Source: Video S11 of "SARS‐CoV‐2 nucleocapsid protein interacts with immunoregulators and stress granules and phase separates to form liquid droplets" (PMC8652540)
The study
The authors look for host partners of the nucleocapsid protein (NCAP) in A549 human lung cancer cells, and use purified proteins to test its physical behaviour with RNA. G3BP1, a stress granule protein, is the comparison protein.

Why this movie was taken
It belongs to the test-tube tests of the material properties of the protein droplets. There are no cells in view. Recombinant GFP-NCAP (green) and RFP-G3BP1 (red), made in bacteria, are each mixed with total RNA from arsenite-treated A549 cells to form droplets. Samples are placed as a drop in a glass-bottom dish and filmed over time; here both proteins are present. Single panel, two-colour overlay: where green and red signals overlap, the display is yellow. The methods give one image every 0.5 s for 5 or 20 min for such films, but the timing of this 109-frame file is not stated and no clock or scale bar is printed.

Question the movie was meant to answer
How are the two proteins distributed relative to each other, and what happens to the droplets' shape and position as they stay in contact with glass?

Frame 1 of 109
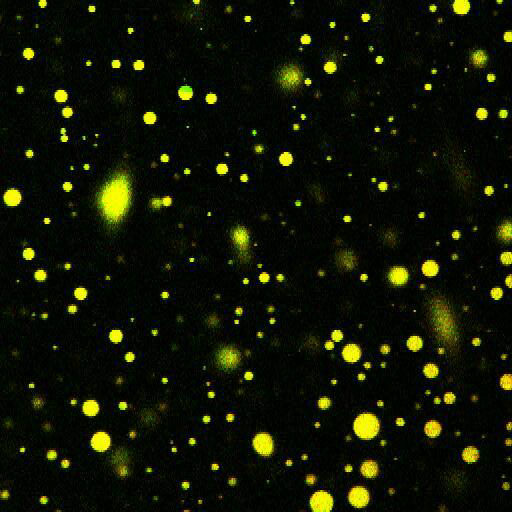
The nucleocapsid protein (NCAP) and G3BP1 have condensed with RNA into shared droplets in a purified mixture without cells. Both proteins bind RNA, and from other work each joins many weak contacts between folded domains, disordered segments and RNA; above a threshold concentration such networks separate from the surrounding solution as a dense, often liquid phase. In cells, G3BP1 uses this chemistry to nucleate stress granules, while NCAP uses related interactions in packaging the viral genome. The film asks whether the two proteins stay mixed, and whether the droplets flow, fuse or spread once they touch glass.

At this moment nearly every droplet carries both GFP-NCAP and RFP-G3BP1, with no core or shell of either protein resolved, although the brightest droplets are saturated in GFP and could hide finer structure. Most in-focus droplets have round outlines, as expected where surface tension shapes a liquid, but a still image cannot show how fluid they are. Their widely varied sizes probably reflect different histories of growth and fusion. Blurred or elongated bodies lie away from the focal plane.

One droplet is a clear exception: across a sharp, straight boundary its upper cap has only about a third to a half of the RFP-G3BP1 signal of its lower part, while NCAP stays bright throughout. It could hold two phases or two adhering droplets of different composition; motion during scanning cannot be excluded from one frame.

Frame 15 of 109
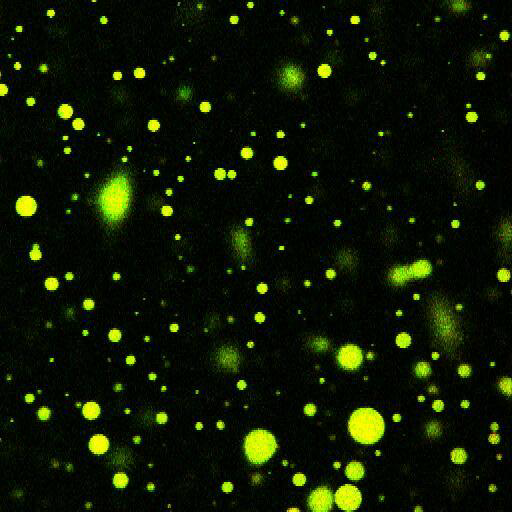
The droplets behave as liquids, and those touching the glass are probably starting to wet it. Two neighbours beside a larger droplet joined and rounded up within about five frames, as surface tension would drive in a fluid condensate. The merged droplet then shifted slightly and faded into a diffuse patch, probably by flattening against the surface. Elsewhere, an in-focus droplet touched a blurred one and formed a broad neck, not yet rounded.

The blurred bodies stay in place while most sharp droplets drift, generally inward from both sides, so the blurred ones are probably spread and anchored on glass. The capped droplet also stayed put and faded into a dim patch over about fifteen frames. Its boundary persisted for at least five of them, too long for motion during a scan, and the cap stayed poorer in RFP-G3BP1 than the rest. Its two parts therefore differ in composition and did not mix visibly. Several large droplets widened nearly in place, perhaps through spreading, settling or fusion.

Nearly all other droplets still show both proteins together. RFP-G3BP1 falls relative to NCAP from about 0.94 to 0.63 where neither signal is saturated, in all four quarters of the field and in drifting droplets too, so bleaching is likelier than selective exit.

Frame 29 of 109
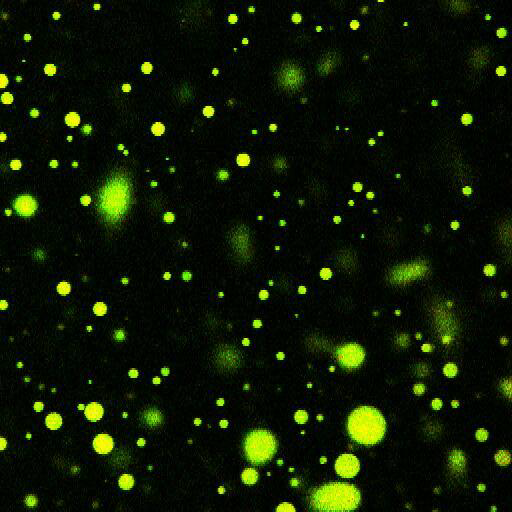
The glass is now visibly competing with surface tension for control of droplet shape. The necked pair filled its neck within about two frames, so its contents still flow, but the body stayed elongated and dimmed. Two larger droplets near the lower edge likewise merged into an oval that has hardly rounded since. The free-looking pair described earlier rounded quickly, so adhesion probably pins these bodies' edges.

Several drifting droplets stop, lose their sharp outline and become dim patches in place. Drift ending as spreading begins fits landing and wetting, with each droplet thinning below the focal plane, though focus alone could mimic part of this. A large droplet beside a dim patch bulged on its far flank and was round again about four frames later, probably after taking in a droplet from above; the quick recovery shows that it is still fluid.

NCAP and G3BP1 still share droplets. Their RFP-G3BP1 signal keeps falling slowly, in drifting droplets as well as landed ones, which fits continued bleaching. Landing droplets look NCAP-dominated mainly because GFP is saturated in bright bodies and hides its own decline while the weaker RFP signal visibly fades.

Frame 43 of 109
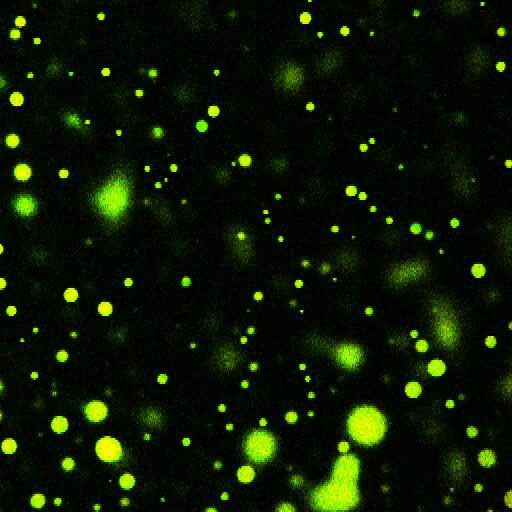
Fusion still moves material quickly, but adhesion increasingly decides the shape that survives. The wide oval near the lower edge touched the droplet above it and formed a broad neck within a few frames. The joined body then kept a boot-like outline instead of rounding, which fits surface tension closing the neck while contact lines stay pinned. Slow internal flow or gelation could also contribute.

Landed patches also capture passing droplets. On the right, a droplet arrived over a dim elongated patch, blurred and merged into it; the patch brightened but kept its long shape, suggesting that the new material spread over an existing wetted footprint. The large elongated patch on the left took in a neighbour and kept a bulge on that side.

Landing droplets again look NCAP-rich before fading, but the right-hand patch later shows mixed NCAP and G3BP1 signal. That weakens preferential NCAP wetting and makes a focus or saturation effect more likely.

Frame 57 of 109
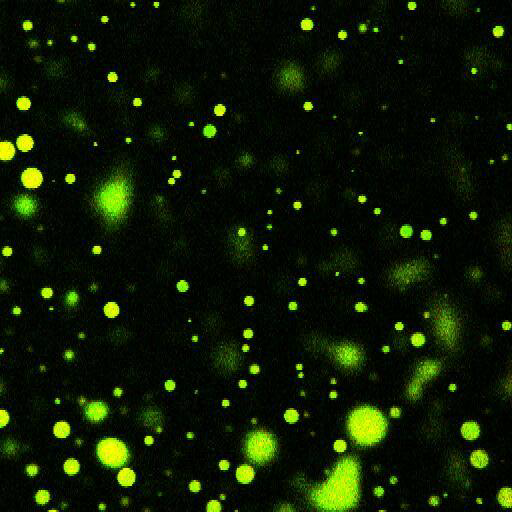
Droplet material keeps flowing after it attaches to glass, but shape now relaxes slowly. The boot-shaped body near the lower edge filled its concave side to become roughly triangular, so my earlier suggestion that this outline was held needs correcting: its edge is only partly pinned, or it creeps as surface tension pulls it toward a rounder form. On the right, two drifting droplets settled against each other and joined into a dim, elongated body with a surviving waist, probably because both were already spreading as they fused.

One mid-sized droplet on the left shows the landing order clearly: it stopped drifting, then its RFP-G3BP1 signal halved over about eight frames while GFP-NCAP stayed bright and its outline shrank. GFP was at or near the detector's maximum throughout, so a matching fall in NCAP would not have shown. Saturation as the droplet thins or leaves focus is therefore the simplest explanation, and G3BP1 need not leave on wetting. Nearby drifting droplets kept both signals, so bleaching alone would not explain this one's drop.

Elsewhere the two proteins still share droplets, but a few sharp, free droplets carry markedly less G3BP1 than their neighbours, so droplet composition is not identical.

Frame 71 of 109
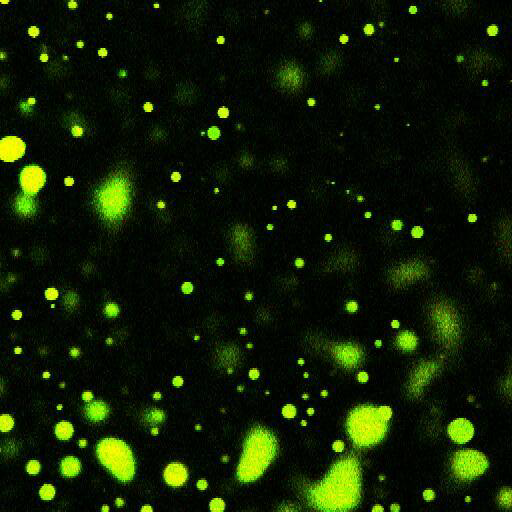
Surface attachment now separates two fusion outcomes. At the left edge, two sharp, apparently unattached droplets joined and became nearly round within about five frames. The two large droplets near the lower edge each took in a drifting neighbour; their necks filled almost as fast, but both bodies remain long ovals. The droplet material therefore still flows readily, and pinned contact lines, rather than general hardening, probably hold these shapes. Slower relaxation of larger bodies could add to this.

The dim two-droplet body on the right lost the waist I described, yet stayed elongated, so its contents levelled within a spread footprint. The triangular body has hardly changed, suggesting that its edge is now held.

Further landings follow the same order: one mid-left droplet stopped, became NCAP-dominated and shrank, while another beside the right-hand patches blurred and dimmed in place. A droplet rich in both signals now touches an NCAP-dominated patch at the left; whether their contents mix is not yet visible.

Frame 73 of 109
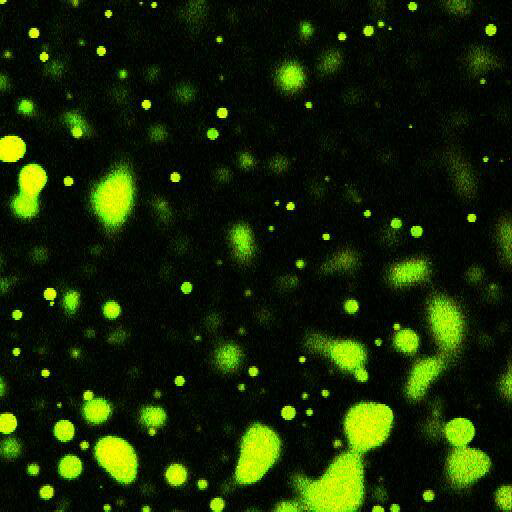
The landed patches brighten together across the field within two frames, without moving or gaining visible material, while several tiny free droplets fade. Droplets cannot all gain protein at once, so the focal plane has most likely shifted toward the glass. The wetted patches are therefore substantial deposits of condensate, and my earlier reading of their dimness as thinning was partly a matter of focus. The larger ones show both NCAP and G3BP1, further weakening selective G3BP1 loss on landing.

Fusion continues alongside this shift. The small droplet on the shoulder of the large body near the lower edge was absorbed almost completely within two frames, leaving a blunt corner, so the contents still flow readily. At the left, the droplet and the formerly NCAP-dominated patch now share a neck, and the patch's G3BP1 signal has risen; mixing or better focus could explain that. A narrow bridge now links the large body to the triangular one, but it may simply have come into focus.

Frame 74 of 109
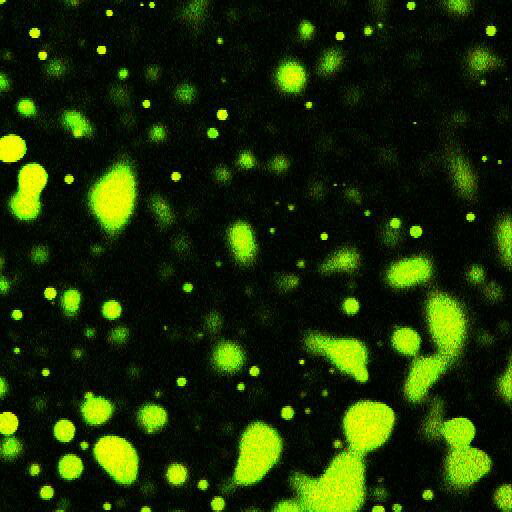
The focal plane is probably still moving toward the glass, revealing more of the condensate's wetted base. Attached patches across the field brighten and sharpen at fixed positions, while several tiny free droplets fade. RFP-G3BP1 signal rises with NCAP in many patches, including the large oval ones, so the NCAP-dominated look of landed material was at least partly a focus effect; the two proteins appear to stay together on the surface.

One change is too local for focus alone. The small droplet beside the mid-right patch lost its notch within a single frame and became a tapered corner of that patch, so the contents flowed together before the outline could round, as expected if the patch edge is pinned. At the left edge, the neck between droplet and patch also widened, supporting true fusion. The two elongated right-hand bodies now look continuous through a narrow bridge, though focus may simply have exposed an existing link.

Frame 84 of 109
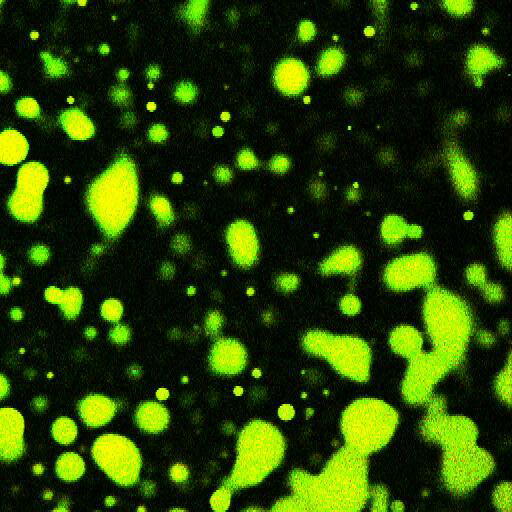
Condensate material keeps flowing into surface-attached patches, which are linking into larger wetted bodies. Several captures come while focus is steady: the small droplet on a lower-left body was absorbed, a notched upper-left patch took in its droplet and became a smooth oval, and the two-lobed body at lower right steadily filled its waist. At the left edge, a free-looking droplet and the patch below it merged into one rounded column. The nearby droplet-patch pair kept a waist, however, so its fusion is slower, probably because its lower half is pinned to glass.

Within the last two frames, after about eight steady ones, attached patches brighten and widen together, again fitting a focal step toward the glass. New links on the right, including one to the round droplet, may therefore be older contacts near the glass.

Larger patches show NCAP and G3BP1 together. The patch left by the capped droplet is an exception: its G3BP1 signal stays low for its NCAP signal even where neither is saturated, so its different composition has outlasted landing.

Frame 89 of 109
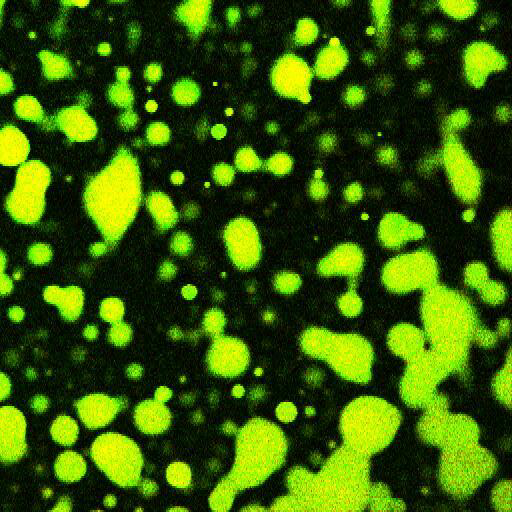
Attached condensates keep collecting small free droplets, and their contents flow together within a few frames. A drifting droplet reaches the large bright droplet near the upper middle, touches it, and is left as a pointed nub on its flank. The mid-right patch draws its small neighbour in until the notch becomes a broad, tapered shoulder, and the three-cornered patch at upper right absorbs its satellite into a blunt lobe. Near the lower edge, the bulb joined to the large body loses its narrow neck and becomes a smooth tail. Surface tension probably fills these necks quickly, while pinned edges slow full rounding.

Attached patches brighten and widen together at once, hold almost steady for three frames, then widen again in the last one; they do not narrow in between. Condensate would not spread in such steps across the whole field, so the focal plane is probably moving toward the glass in stages. The faint bridges that sharpen now are therefore weak evidence of new fusion. NCAP and G3BP1 remain together in the larger bodies; the formerly capped body still shows much weaker G3BP1 on its upper side.

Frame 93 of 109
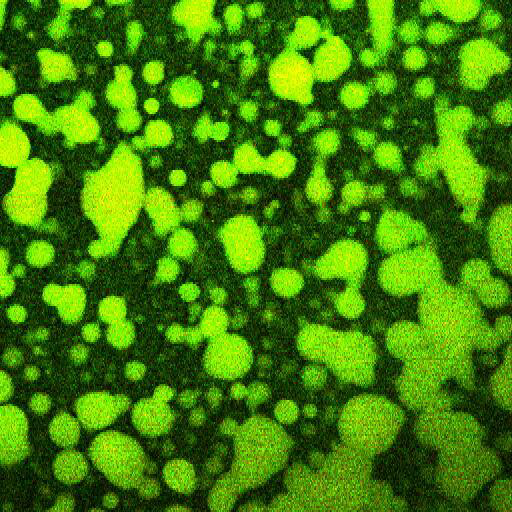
The condensates mostly hold their shapes while the focal plane sinks through them into the glass-contact layer. Dozens of small, dim deposits emerge at fixed positions and existing patches gain wider skirts, which fits droplets spread broadest at their base, although blur adds some width. The large lower-right bodies dim while keeping their outlines, so the focus is probably passing below them there first, on slightly tilted glass, or because the lower part of each frame is scanned later, rather than their material leaving. A haze rises between droplets, about threefold in GFP, perhaps from protein adsorbed on the glass or scatter; the noise rises with signal as before, so raised detector gain is unlikely.

Genuine flow is modest: the pointed nub on the large upper-middle droplet becomes a blunt corner, as surface tension would drive. The dark gap closing within the right-hand cluster and its thickening bridges could be fusion or simply newly visible bases. RFP-G3BP1 weakens relative to NCAP across the field, too uniformly to suggest demixing. Both signals remain within the same bodies, though the capped body's upper side is still poor in G3BP1.

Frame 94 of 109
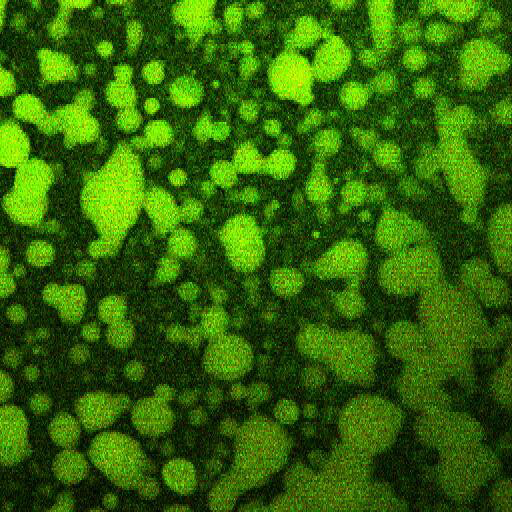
The condensates hold their shapes and positions, with no clear new fusion or spreading, while both protein signals fall together within one frame. Loss of NCAP and G3BP1 from the droplets should shrink or reshape them, but even the faintest lower-right bodies keep their outlines. The dimming is stronger in the lower half than in the upper half, where the haze has hardly fallen. A focal plane sinking through tilted glass could do this, as could a change part-way through the top-to-bottom scan; neither involves the material.

This dimming removes most of the saturation I worried about at the start. The large lower-right bodies now show GFP-NCAP and RFP-G3BP1 at an even ratio throughout, apart from grain that is mostly noise, with no core, rim or separate domain; this supports a single mixed phase in these bodies at this resolution. RFP-G3BP1 is relatively more visible in these dim bodies, so its weakening in my last note was not a steady trend.

The dark seam between the two upper bodies of the right-hand cluster persists, so they have not fully merged along that contact.

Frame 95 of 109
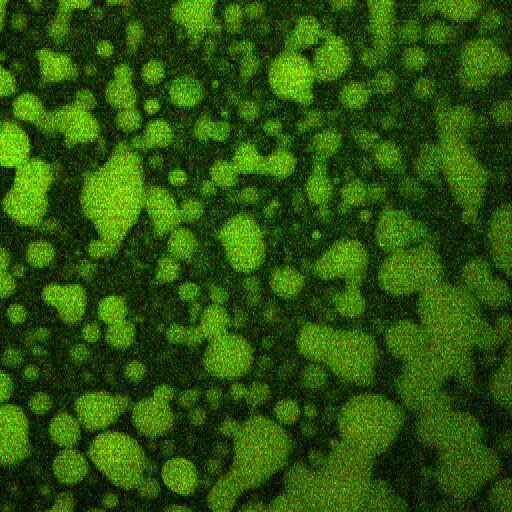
The condensates keep their shapes, positions and contacts, so the further loss of signal again says little about the material itself. NCAP and G3BP1 dim together, by a fifth to nearly a third in the upper half, while the bodies in the lower half hardly change. Dissolution should shrink outlines, and none shrink. Haze and bodies in the upper half fall by nearly the same fraction. The two falls therefore look like one drop that began while the previous frame was being scanned from top to bottom, reaching the lower half then and the upper half now. Focus passing below the contact layer could cause it; dimmer illumination is also possible.

The dimming is useful because no droplet is now saturated. The large upper-middle droplet shows both proteins intermixed with no resolved core or shell, extending the single-mixed-phase reading from the wetted bodies to one of the brightest, rounder condensates. The capped body nearby breaks the pattern: its upper side is weaker in both proteins, and more so in G3BP1.

The seam in the right-hand cluster is fainter, but with contrast falling this is not good evidence of fusion; the gap beside the upper-middle droplets persists.

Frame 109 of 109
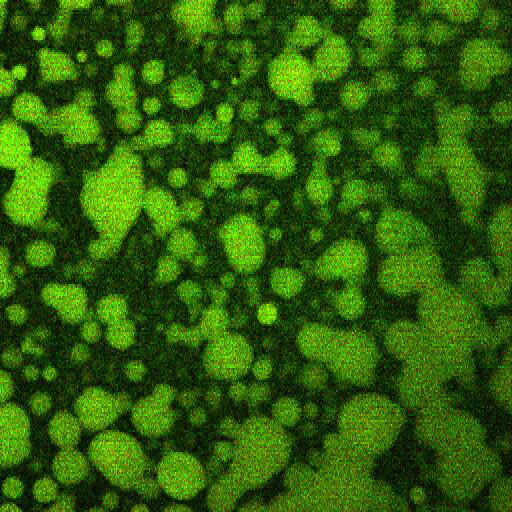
The glass layer keeps gaining condensate from above. Small droplets carrying both NCAP and G3BP1 appear one by one in formerly empty gaps: two near the lower-left corner early, others near the upper-left edge and below centre late. Their staggered arrival, while older patches keep their positions, fits settling better than a focal shift. A bright tiny droplet near the centre broadens in place by about 40% within two frames without dimming, as expected if it is settling into focus or beginning to wet the glass.

The clearest growth is in the round droplet near the bottom edge, whose area rises steadily by about two thirds while it stays round, probably by spreading or taking in unseen material. Elsewhere shapes are nearly arrested: the tapered droplet at lower left stays tapered, two touching round droplets beside it stay separate, the mid-right pair keeps its neck and the right-hand seam remains. The large lower-right network barely changes, consistent with pinned edges and slow relaxation at that size.

Signal recovers by about an eighth, further evidence that the earlier dimming was not dissolution. NCAP and G3BP1 stay evenly mixed in nearly all bodies. The capped body does not: its upper side still has less of both proteins and a lower G3BP1-to-NCAP ratio (about 0.4 against 0.55), so a difference in composition lasted to the end. A few smaller patches are also G3BP1-poor.

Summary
NCAP, G3BP1 and RNA form shared condensates, probably held together by many weak contacts, as known for RNA-binding proteins. No timing is given, so times are frame numbers.

At frame 1, mostly round droplets carried both proteins; one had a G3BP1-poor cap. By frame 15 two neighbours had fused and rounded within about five frames, showing liquid behaviour, while G3BP1 signal fell field-wide, probably by bleaching. From frames 15 to 71, drifting droplets stopped, blurred and became fixed patches, best explained by landing and wetting. Patches captured passing droplets: necks filled quickly, but joined bodies stayed boot-shaped (43), triangular (57) or oval (71), probably because glass pinned their edges.

From frames 72 to 93, attached bodies brightened and widened together in steps (72–74, 83–85, 89–93), mostly focal shifts toward the glass; this revealed broad, connected deposits. Local captures continued. Signals fell at frames 93–95 without shrinkage, so dissolution is unlikely. By frame 109, new droplets had settled into gaps, one round droplet had grown by about two thirds in area, and the largest network barely changed.

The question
The movie answers this partly. NCAP and G3BP1 share essentially every resolved condensate, free or attached, and nearly all show an even mixture without core, shell or separate domain. Frames 95–109 are the best evidence, because nothing is saturated and G3BP1-to-NCAP ratios fall within a narrow range across about a hundred bodies. Sharing is not perfectly uniform: some droplets are poorer in G3BP1, and the capped body of frame 1 remains unequal at frame 109. Structure below resolution remains possible.

On glass, droplets lose their drift, stay in place, spread into irregular footprints and link with neighbours (frames 15–74). Frames 43 and 74 show this best. The amount and rate of spreading are uncertain, because focus and brightness changes from frame 72 onward exaggerate growth and no clock or scale is given.

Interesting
One droplet kept a G3BP1-poor side from frame 1, through landing, to the end. It might contain two phases, or two droplets of different composition might have adhered without mixing; slow internal exchange would preserve either. In other work, purified NCAP–RNA condensates exchanged protein slowly, recovering only about 12% in two minutes after bleaching, and fused slowly [PMC7820290]. I am confident of the asymmetry, not of its cause, and it is a single case. Mixing separately prepared G3BP1-rich and G3BP1-poor droplets, and photobleaching across the boundary, would test it.

Landing droplets often looked NCAP-dominated (frames 29–71). NCAP might wet glass first, but GFP was saturated in the one I can follow best, so its decline was hidden while G3BP1 visibly faded, and G3BP1 signal rose again with focus (73–74). I think saturation is likelier. Unsaturated z-stacks with swapped fluorophores would test this.

Necks filled within a few frames while whole outlines stayed irregular. Pinned edges could arrest the shape of a still-liquid condensate, so an irregular shape need not mean a gel. I am moderately confident; slow relaxation of large bodies could contribute. Two touching bodies in the right-hand cluster also kept a seam (frames 93–109), where an adsorbed layer, local ageing or mere contact on glass could block fusion. Comparing passivated with bare glass, and photobleaching recovery in free, attached and seamed bodies, would separate these explanations.

